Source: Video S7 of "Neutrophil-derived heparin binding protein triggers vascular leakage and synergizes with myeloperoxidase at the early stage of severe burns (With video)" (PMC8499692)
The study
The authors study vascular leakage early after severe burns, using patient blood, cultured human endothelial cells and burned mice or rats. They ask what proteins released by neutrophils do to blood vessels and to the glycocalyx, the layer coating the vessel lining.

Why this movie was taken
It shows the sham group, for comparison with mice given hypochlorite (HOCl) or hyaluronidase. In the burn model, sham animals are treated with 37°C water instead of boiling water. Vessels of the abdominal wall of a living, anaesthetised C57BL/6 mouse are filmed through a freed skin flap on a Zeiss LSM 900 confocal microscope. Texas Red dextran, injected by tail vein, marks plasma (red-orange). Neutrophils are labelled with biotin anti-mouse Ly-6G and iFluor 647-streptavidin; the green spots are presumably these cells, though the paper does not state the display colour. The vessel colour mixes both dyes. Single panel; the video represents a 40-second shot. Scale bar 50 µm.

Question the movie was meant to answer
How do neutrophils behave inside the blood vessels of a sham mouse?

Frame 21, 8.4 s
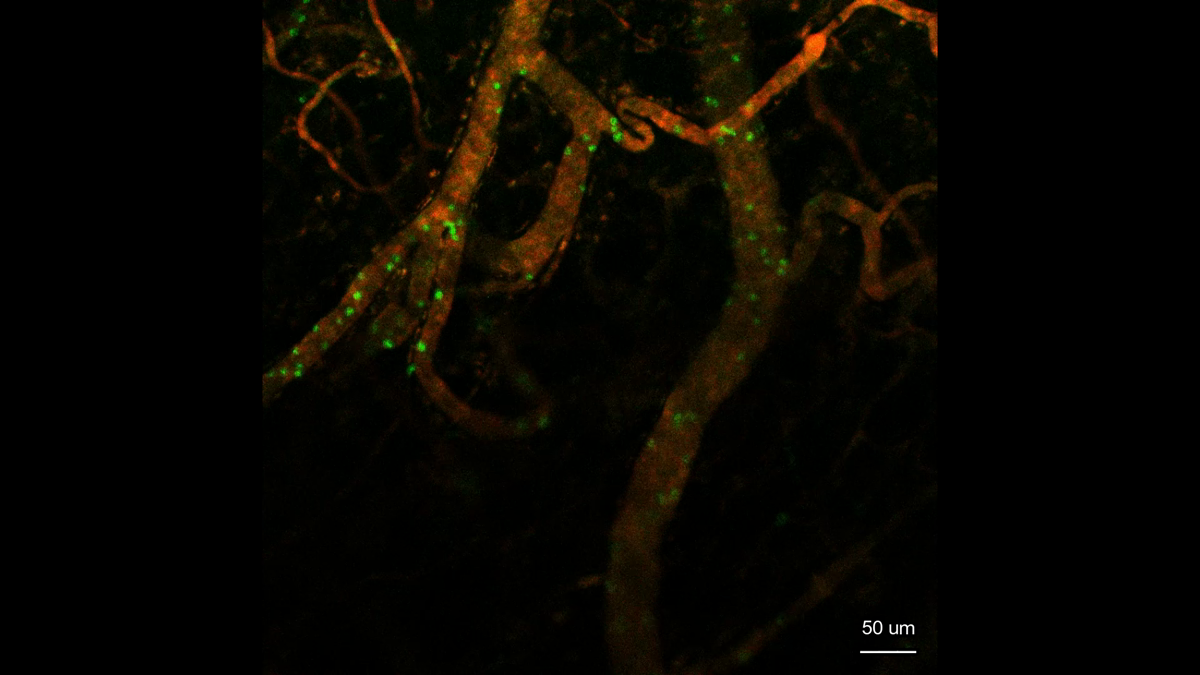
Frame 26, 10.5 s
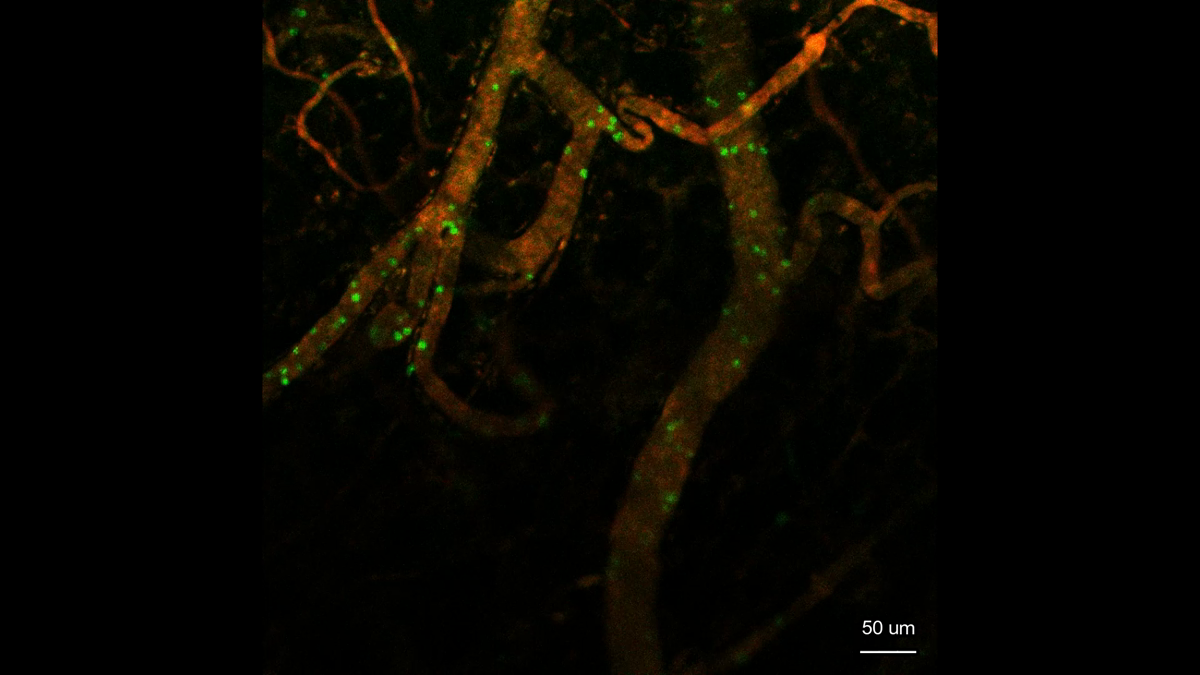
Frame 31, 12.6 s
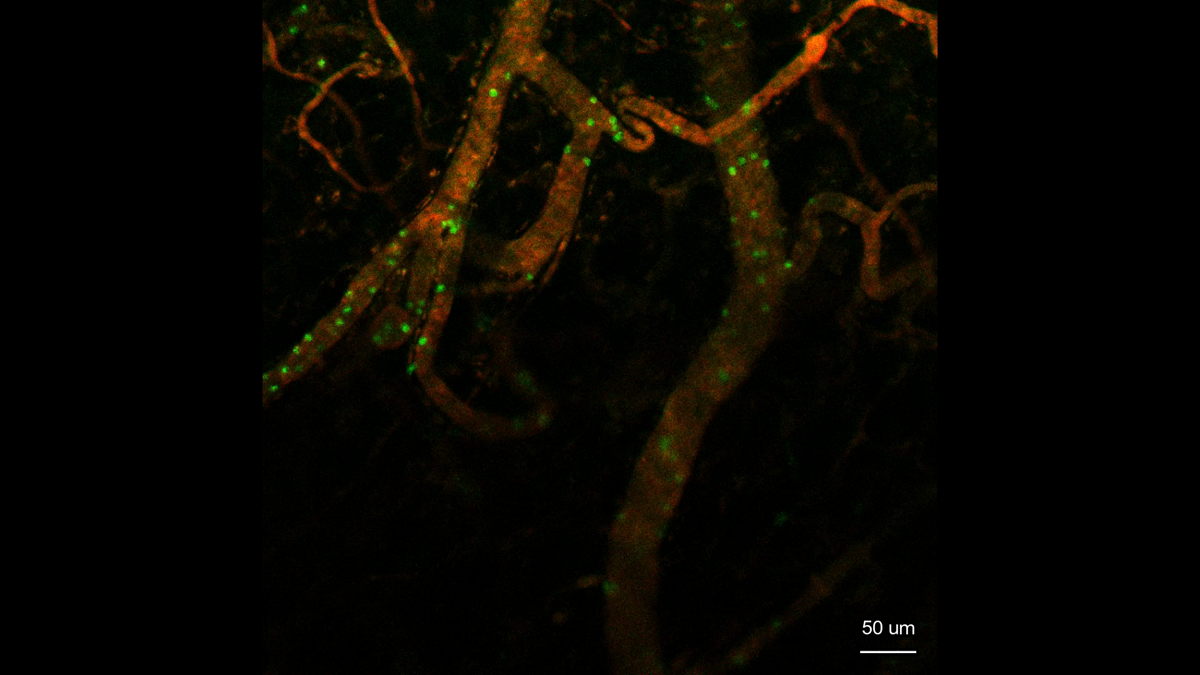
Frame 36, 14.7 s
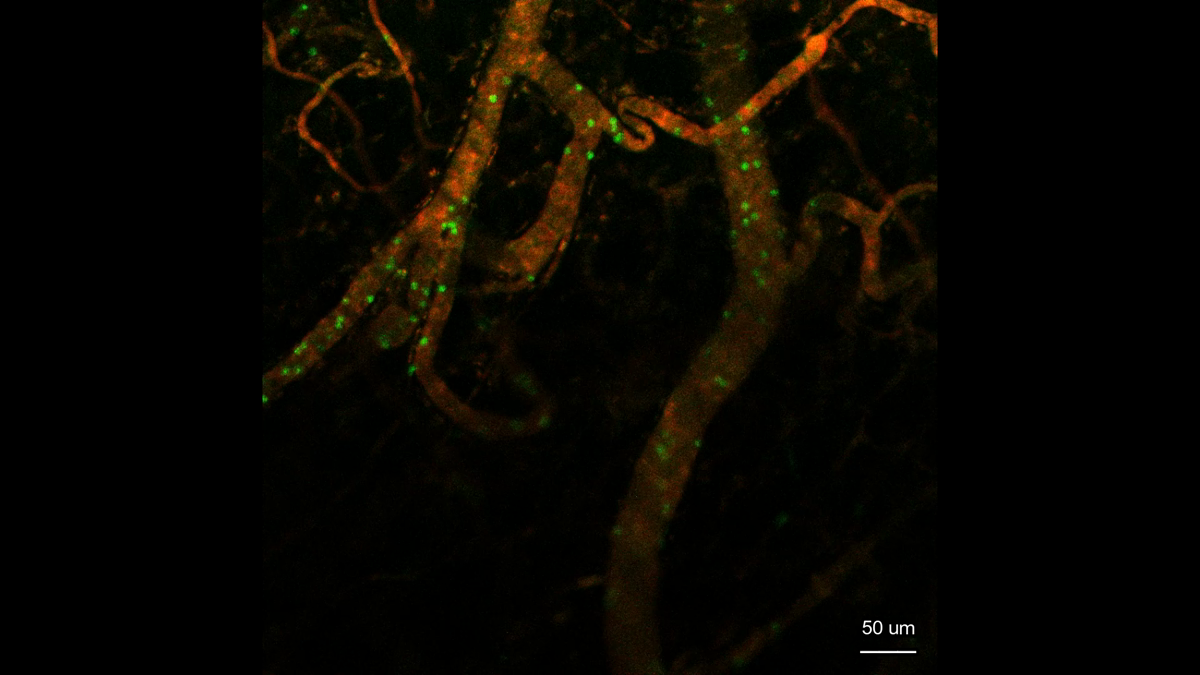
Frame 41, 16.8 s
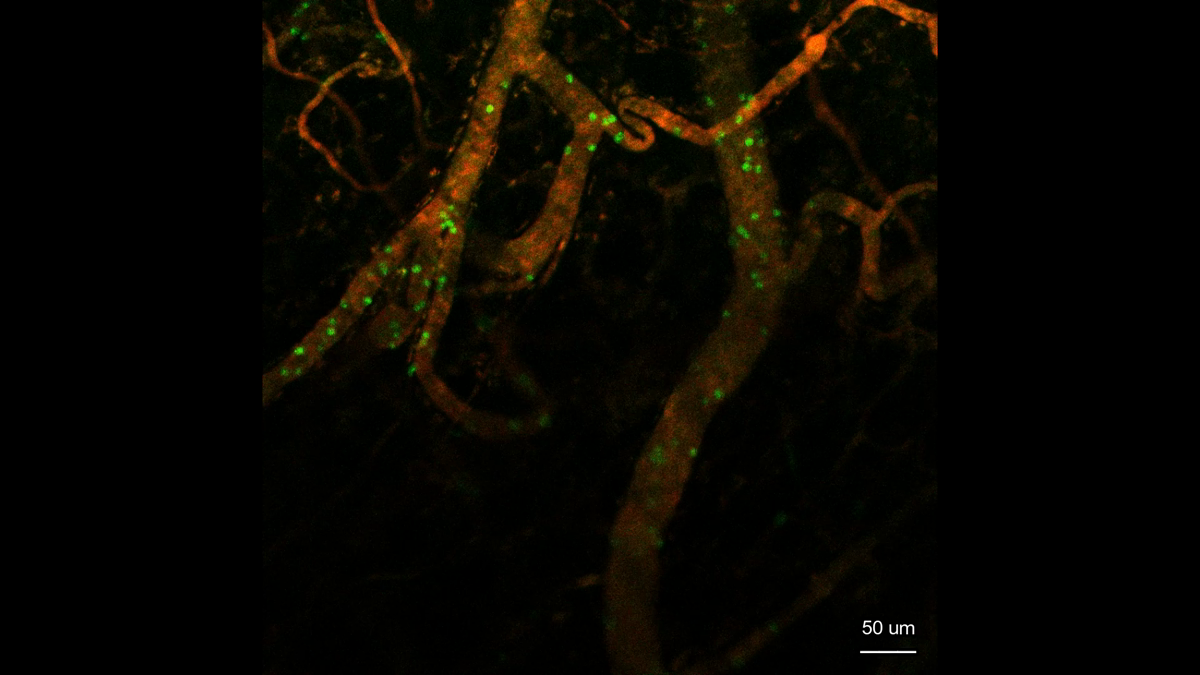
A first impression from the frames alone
One neutrophil appears to brake gradually into the ring rather than stop abruptly. Seen (pairing by eye): a cell in the looping branch holds or creeps from about 8.4 to 16.8 s and makes a larger slip at about 18.9 s. It then takes progressively smaller steps toward the gap until it settles at the rim around 29.5-31.6 s and stays. Most other cells move in irregular bursts. Inference: this looks like a rolling-to-arrest transition over roughly 10 s. It could reflect progressive β2-integrin engagement, a local chemokine or adhesion-molecule gradient, or simply falling shear near a stagnation point. The notes describe the ring cells as settled, but not this deceleration.

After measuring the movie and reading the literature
Neutrophil creeps stop-and-go toward a vessel junction
The one neutrophil said to brake smoothly into a ring of cells at a vessel junction was already creeping, made one jump, paused about one cell short of the ring and then crept on, so a special braking event is not shown.

What could not be tested comes first: the movie holds one image per 2.1 s, so plasma speed and shear are unmeasured, and there is no integrin or chemokine read-out. Cause is therefore open.

In this sham mouse, vessel limbs converge on a junction where neutrophils sit round a small dark gap. The first reader saw one cell brake smoothly into that ring and stay. The cell is real. It creeps from 66 to 49 µm from the gap in 15 s, slips 18.7 µm in one interval past a dimmer cell, then advances 2.6, 2.4, 0.5, 4.4, 0.6, 0.2, 0.3, 2.6, 2.3 and 0.9 µm. Its identity across the slip is inferred.

The step sizes do fall over the reader's window (p 0.044; 0.012 if extended to 33.7 s), which favours the reader. But the fall needs the one slip: without it p is 0.16, and from just after the slip to the end 0.26. The cell was not faster before the slip than after it (p 0.53). The supposed settling was a pause 12-13 µm from the gap centre, which the cell then left. A lasting stop is not seen before the movie ends.

Is the ring needed for slowing? Both bright cells tracked in this limb slow (2 of 2), but the follower does so 68-86 µm away, and neither shows a clear relation of speed to distance (p 0.25 and 0.13). The two cells' steps covary (rho 0.51, p 0.04), so shared flow may contribute. Of three arrivals at the ring, one is halting, one shows no slowing and one stops abruptly, the last two with uncertain pairing. Across S7, S8 and S9, slowing tracks exceed speeding ones 23 to 13 of 84, and 14 to 11 of 60 at a stricter threshold: a weak trend in the reader's direction, not tied to junctions.

Ordinary stop-and-go wall movement is the best reading. Jerky rolling is described in the nearest paper opened, though on a much finer time scale; integrin-linked deceleration is reviewed; and speeds near 1 µm/s match slow rolling in flow chambers.

The source paper says sham cells flow freely and shows stills without speeds. At least the two bright cells tracked here creep at about 1 µm/s, which qualifies that wording for this vessel; surgical handling could contribute (inference). What remains new is one cell's pause beside a cluster, which is of low interest.

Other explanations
1) Integrin-driven rolling-to-arrest in A: about 8%. For: decline in the reader's window. Against: needs the one jump, A resumes, lasting arrest not seen. Mechanism untested.
2) Lower shear at the apex, or crowding by cells already there: about 12%. For: 3 cells hold the rim from about 15 s to the end; A pauses about one cell diameter short. Against: no speed-distance relation in A (p 0.25) or B (p 0.13); B slows far upstream. Shear unmeasured.
3) Shared flow change: contributor, about 5% as sole cause. For: A and B advances covary, rho 0.51, p 0.04, 16 intervals, 2 cells. This remains a real confounder of any 'braking' reading.
4) Wrong pairing at the jump: about 5%. For: 2.1 s sampling. Against: nearest candidate, brightness, emptied former site.
Other arrivals at the ring, pairing uncertain: E (one of two touching cells at t=0) came in with 3.7, 5.4, 1.6, 6.9 µm steps, no slowing; F, from the other limb, jumps in to 14.5 µm and is at 10-12 µm from the next image on. So 1 of 3 arrivals, A, is halting; too few to separate flow from cell activation.
Drift: up to 1.2 px locally, corrected.

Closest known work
Nearest, opened in passages: PMC1839892 describes leukocyte rolling as irregular, jerky stop-and-go with fluctuating speeds, in vitro and in silico. Same: halting advance. Differs: their pauses are 0.1-0.16 s, far below this 2.1 s sampling, so only a qualitative likeness.
PMC3392659 (passages opened): intermediate-affinity integrin decelerates rolling leukocytes before arrest. Same as the reader's proposed mechanism; nothing here measures it.
PMC5098908 (passages opened): slow rolling 1.55 and 0.84 µm/s in flow chambers. Same speed range as A; different setting.
PMC3919751 (passages opened): 61 µm/s in unstimulated mesenteric veins. Differs: far faster.
PMC6008471 (passages opened): adherent leukocytes sit after vessel expansions in vivo. Similar place preference, not a converging apex.
PMC4007766 (not opened; listing).
Left as new: only the anecdote of one cell pausing one diameter short of a cluster at a confluence.

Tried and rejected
Monotone deceleration over A's whole approach: not supported. Speed falling with distance from the gap: A p 0.25, B p 0.13. Excess of slowing tracks over three movies: 23 vs 13, then 14 vs 11 at the stricter threshold; weak. Tracker control: with the 11 px limit it follows B over all 20 images and A after the jump but breaks A at the jump; with a 23 px limit it still breaks A and mislinks B, so fast cells are under-sampled in the a check counts. Rim permanence: the left slot is filled 0-6.3 s, empty 8.4-29.5 s (brief passer near it at 25.3 s) and refilled at 31.6 s.

